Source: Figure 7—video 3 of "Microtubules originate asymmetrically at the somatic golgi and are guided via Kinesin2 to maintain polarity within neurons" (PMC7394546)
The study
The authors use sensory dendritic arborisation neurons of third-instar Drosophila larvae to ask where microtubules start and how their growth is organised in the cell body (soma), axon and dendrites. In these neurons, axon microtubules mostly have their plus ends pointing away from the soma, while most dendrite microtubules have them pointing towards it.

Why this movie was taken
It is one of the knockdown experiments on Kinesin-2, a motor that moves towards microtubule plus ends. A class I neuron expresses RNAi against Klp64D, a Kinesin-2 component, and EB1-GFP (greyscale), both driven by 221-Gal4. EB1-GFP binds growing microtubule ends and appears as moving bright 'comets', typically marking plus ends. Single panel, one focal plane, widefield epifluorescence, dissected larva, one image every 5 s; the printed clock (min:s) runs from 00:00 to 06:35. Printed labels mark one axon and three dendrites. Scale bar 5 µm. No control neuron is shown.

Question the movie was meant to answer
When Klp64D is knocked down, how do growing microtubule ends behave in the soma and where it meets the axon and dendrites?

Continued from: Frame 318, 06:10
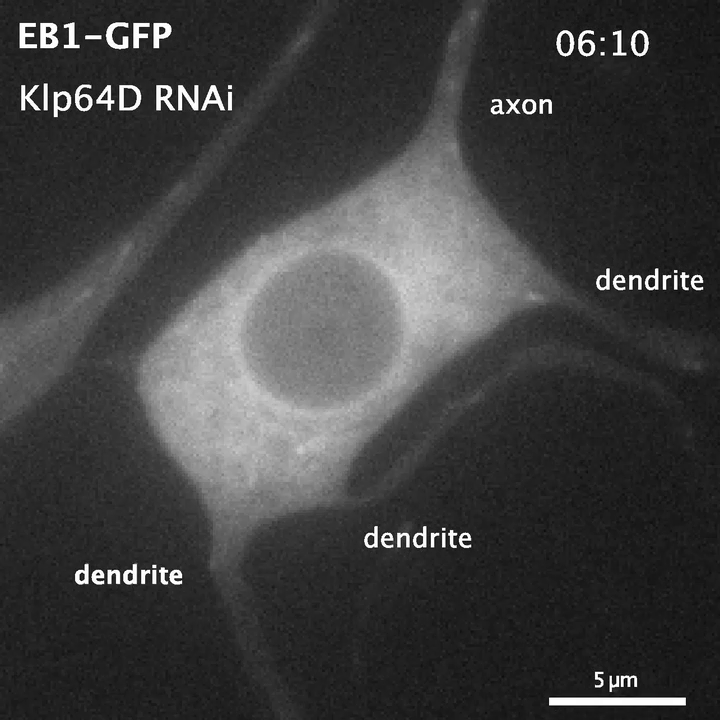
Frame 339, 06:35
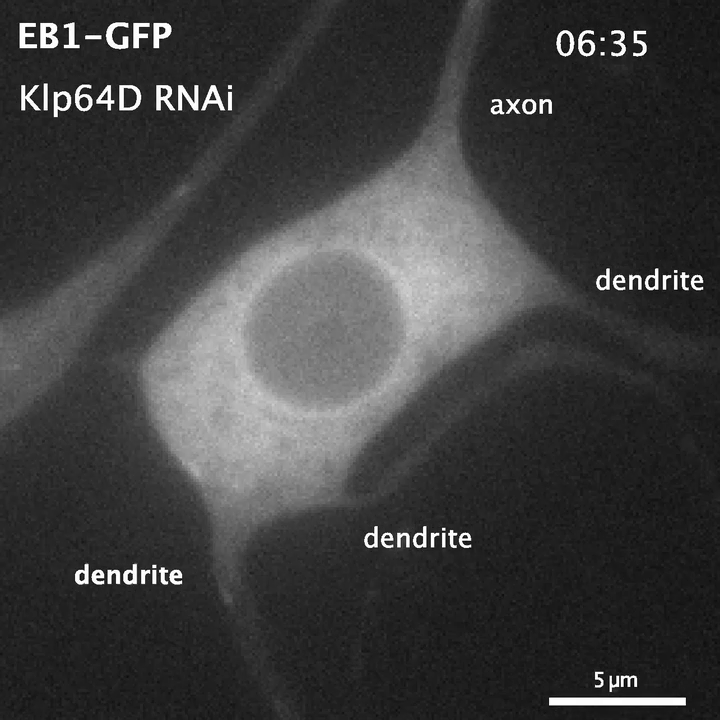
Two more growing ends head for the lower-left dendrite while none visibly advances along the axon. The perinuclear tip keeps its course and advances about 2 µm by 06:25 (0.15 µm/s), but is lost short of the neck by 06:30, so it probably stopped growing or left focus. A second tip follows the far cortex toward the same dendrite from 06:20, covering about 2.5 µm in 15 s, and is just outside the mouth at 06:35. The cortex may steer it there. The tip at the axon entrance stays in place and fades, so arrival there did not become visible passage.

In the lower-left dendrite's proximal shaft, another EB1 tip grows outward by about 1 µm between 06:15 and 06:35. It lies ahead of both approaching tips, so it is a separate plus end opposing the resident array; its origin is unseen. The middle dendrite's outward tip fades distally by about 06:25, while the upper dendrite's arrival grows into the soma by 06:20.

Overall, growth continues under knockdown with both orientations in every labelled dendrite and occasional entry from the soma. That fits weakened Kinesin-2 guidance, although one neuron cannot show how often this happens.

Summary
This neuron should maintain opposite microtubule arrays from one soma, with plus ends outward in the axon and somaward in dendrites. Under Klp64D knockdown EB1-GFP comets still grow, at roughly 0.1–0.2 µm/s in the soma and about 0.08 µm/s in the dendrite shafts. Dendrites deliver plus ends inward: from the upper dendrite at 00:00–00:35 and 01:50–02:35, from the lower-left at 04:30–05:20, and along the middle one at 03:55–04:20. But all three also carry plus ends growing outward, for example in the lower-left shaft at 00:25–01:50, in the upper at 03:05–04:05 and in the middle from about 04:50 to 06:20. Dendritic polarity is therefore mixed.

Within the soma, headings vary. Some tips go to the axon (00:10–00:35, 05:50–06:10), one grows from the axon base back into the soma (00:35–01:10), one passes the axon base without entering (02:05–02:35), and several head for dendrites. This fits weakened steering by Kinesin-2, which is linked to growing ends through APC and EB1 and can guide them along stable microtubules at dendrite branch points (PMC5940173).

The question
With Klp64D knocked down, growing ends in the soma are not reliably turned toward the axon and are not fully kept out of dendrites. The clearest entry follows the cortex into the upper dendrite and about 2 µm along its shaft (03:45–04:30). Tips also cross the lower-left neck at 02:50–03:00, followed by outward shaft growth to 03:40, and another reaches that neck at 04:20 but is lost there. Axon entry still occurs (by 00:35, probably again at 03:15–03:40). Counting only tracks that could be followed over at least 1 µm, 21 dendritic tips grow outward and 17 inward. In the paper's companion control neuron, the same count gives 0 outward and 8 inward in dendrites, and only outward growth in the axon; a Kap3-knockdown neuron, lacking another Kinesin-2 subunit, gives 14 outward and 3 inward. Outward dendritic growth thus looks abnormal and shared by both knockdowns. These are single neurons in one focal plane, many outward tips begin inside the shaft, and declining GFP signal may hide late comets.

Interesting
1. The nuclear envelope seems to deflect growing microtubules (00:50–01:00, 05:25–05:30). The nucleus could thus redirect dendritic arrivals toward other exits, independently of motors. I am moderately sure of the bending, less sure of its cause. Displacing the nucleus, or imaging in three dimensions, would test it.

2. At about 04:30 two tips part from nearly the same place in the lower-left shaft, one growing to the soma and one away from it. Microtubules may therefore start locally in both orientations, so mixed polarity need not all come from somatic entry. I am fairly sure of the divergence; local initiation is a guess. Imaging minus ends or γ-tubulin alongside EB1 in the shaft would test it.

3. Two EB1 tips grow in line from the nucleus side toward the lower cortex at 03:25–03:45, and tips repeatedly follow the cortex to dendrite mouths. They may share tracks or be led by the cell edge when Kinesin-2 is scarce. Confidence is moderate for the paths and low for the cause. Imaging all microtubules alongside EB1, in control and Klp64D-mutant neurons, would show whether tips follow existing microtubules.

